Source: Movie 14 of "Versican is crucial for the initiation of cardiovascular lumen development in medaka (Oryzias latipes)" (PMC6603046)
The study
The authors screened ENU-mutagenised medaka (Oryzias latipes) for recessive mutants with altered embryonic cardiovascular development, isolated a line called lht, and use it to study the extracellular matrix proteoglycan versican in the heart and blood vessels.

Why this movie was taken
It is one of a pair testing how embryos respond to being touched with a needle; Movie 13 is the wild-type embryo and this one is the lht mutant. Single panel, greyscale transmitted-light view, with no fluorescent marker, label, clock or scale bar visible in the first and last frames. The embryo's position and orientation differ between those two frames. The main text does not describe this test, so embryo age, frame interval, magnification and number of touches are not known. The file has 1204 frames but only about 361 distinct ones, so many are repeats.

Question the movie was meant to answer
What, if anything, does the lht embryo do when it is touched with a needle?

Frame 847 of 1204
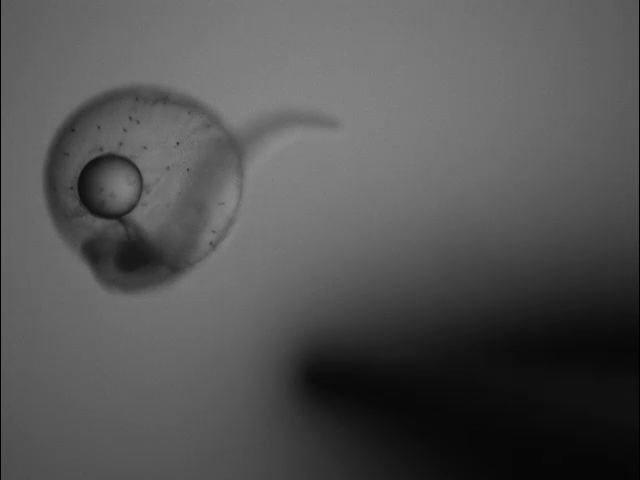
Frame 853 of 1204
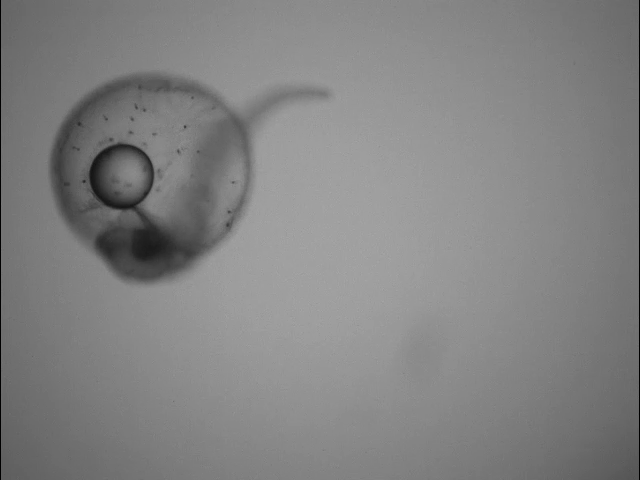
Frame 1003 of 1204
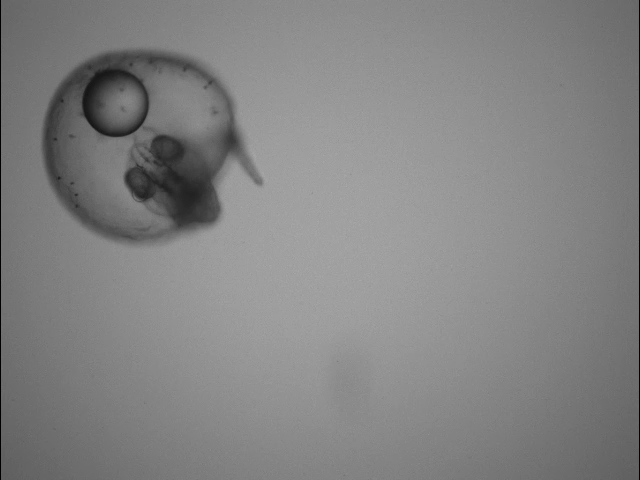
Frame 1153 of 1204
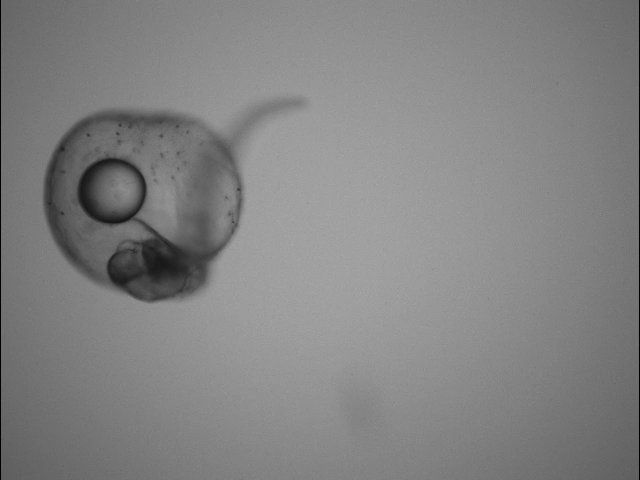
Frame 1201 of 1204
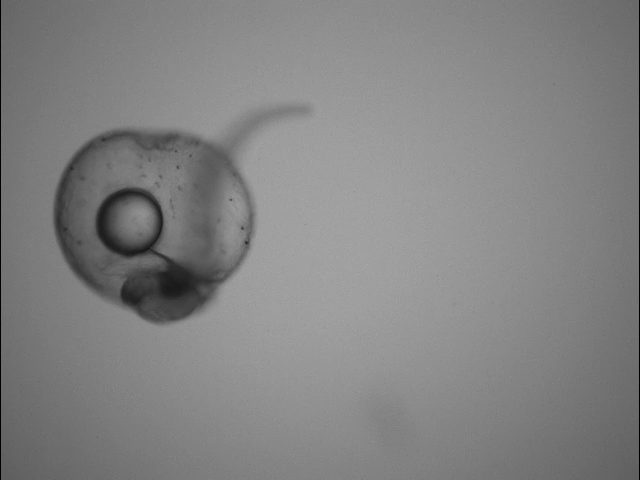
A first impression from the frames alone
A heart drawn out into a taut strand keeps a steady beat before and after a vigorous movement bout. In the quiet periods (about 853-925 and 1030-1201) the strand bows into a two-walled loop and pulls straight about every 15-16 file frames, while head, yolk and tail hold still. The interval looks much the same before and after the large tail bout and during the slow roll. A narrow stretched tube under a swollen pericardium is typical of fish heart mutants. The inference is that pacemaking and contraction survive extreme elongation and are not visibly disturbed by body movement. The tube slackens in one phase and is taut in the other, so each contraction probably loads its two attachments, at the head and on the yolk. With about five distinct images per beat, chamber order, small irregularities and blood flow cannot be judged.

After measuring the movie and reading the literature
Mutant fish heart beats alike around body movement
In one mutant medaka embryo the heart, a thin unlooped tube, beat at about the same pace before and after one burst of tail movement; the paper already reports the beating tube and its normal rate.

What could not be tested comes first. No beats were countable during the tail bout, the wild-type touch movie gave no measurable heartbeat, and this movie has no cardiac marker or clock. Everything below is one embryo, one bout and fourteen heart openings.

The lht heart never loops. Here it shows as a thin strand between head and oil droplet, which swells into a two-walled bulge and closes again. After stabilising on the droplet, fast change is concentrated on the strand. The rhythm is 16.1 file frames before the bout (95% interval 15.7-16.6) and 15.9 after (15.6-16.2), a difference of -1.7% to +4.9%; removing the one near-duplicate frame does not matter. Yolk pigment, head and background yolk show no significant shared rhythm.

Some measurements are less tidy. A strict threshold finds twelve of the fourteen openings, single intervals range from 12 to 18 frames, and the periodic model explains 71% and 47% of the signal. The droplet interior flickers weakly at the beat period in the second window, for an unknown reason, although its position does not. Nine intervals fit the hidden gap best, but a short pause remains possible.

That the strand is the heart rests on position and shape. The paper's mutant tube lies here, carries heart-muscle markers, and is rhythmic in two of two other mutant movies.

The interpretation is partly supported. Persisting beat in the unlooped tube is right, and the paper reports it: continuous peristaltic beating, with rates like wild type. Loading of the attachments is not shown. The head patch differed by at most 0.03 pixel between phases, significant in one axis but too small to interpret; an injected half-pixel shift was detected. Force was not measured, nor was extreme stretch or a swollen pericardium.

What is left as new is the similar beat interval on both sides of one movement bout. It is unsurprising: near-hatching medaka show almost no heart-rate variability and nervous control is reported after hatching, whereas killifish embryos do arrest the heart when startled. That this explains the present embryo is inference and was not tested. The nearest paper opened is the source itself, and the finding is ordinary.

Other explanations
1) A transient slowing or pause during the bout, recovered afterwards: nine intervals fit the gap best but beats are hidden. Likelihood 15%, not excluded.
2) Steady rhythm because this tube lacks blood load rather than because nervous control is immature: needs WT timing, which failed. 15%, untested.
3) A vessel or membrane pulled by a hidden heart: two walls bulge apart and the paper's tube lies here; no marker in this movie. 4%.
4) Body roll, needle or vibration: needle absent after 853, signal survives droplet stabilisation, droplet position lacks the period. 2%.
5) Repeated frames: one near-duplicate among the sampled steps of both windows, no effect on the fit. 1%.
6) Aliasing of a faster beat: about five images per beat; would need an implausible heart rate. 2%.

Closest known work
Nearest: PMC6603046 (source, opened): same mutant, same beating unlooped tube, same unaltered rate. Left as new: only the unchanged interval on both sides of one movement bout.
PMC9803310 (opened, passages): stage 36 medaka (n=5) have near-constant beat rate, variability growing after hatching; same expectation, but no mutant and no touch in the embryo data read.
PMC13200724 (opened, passages): killifish embryos arrest or slow the heart on mechanical startle, vagal; closest stimulus test, opposite outcome.
PMC7005164 (opened, passages): medaka embryo heart rates and sampling; no mutant or touch test found.
PMC5012308 (opened, passages): tube hearts under pericardial edema in mercury-treated medaka; different cause.
PMC10060984 (search result only): acute cardiac loading in zebrafish larvae.

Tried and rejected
WT heart timing in Movie 13, frames 1-360, region around the upper WT embryo: no coherent rhythm (best power 0.20, driven by moving tissue); needle and neighbours move, so this is not evidence that WT differs. Beat counting in 928-1012: strand foreshortened. Early touches 259-304: strand straight, openings not resolved, needle intrudes. Head-versus-droplet tracking: amplitude uncalibrated. Low-magnification openings of Movies 4 and 5: no clean rhythm. First stabilisation and rhythm scripts failed and were rerun. Yolk-contraction literature search: nothing useful.

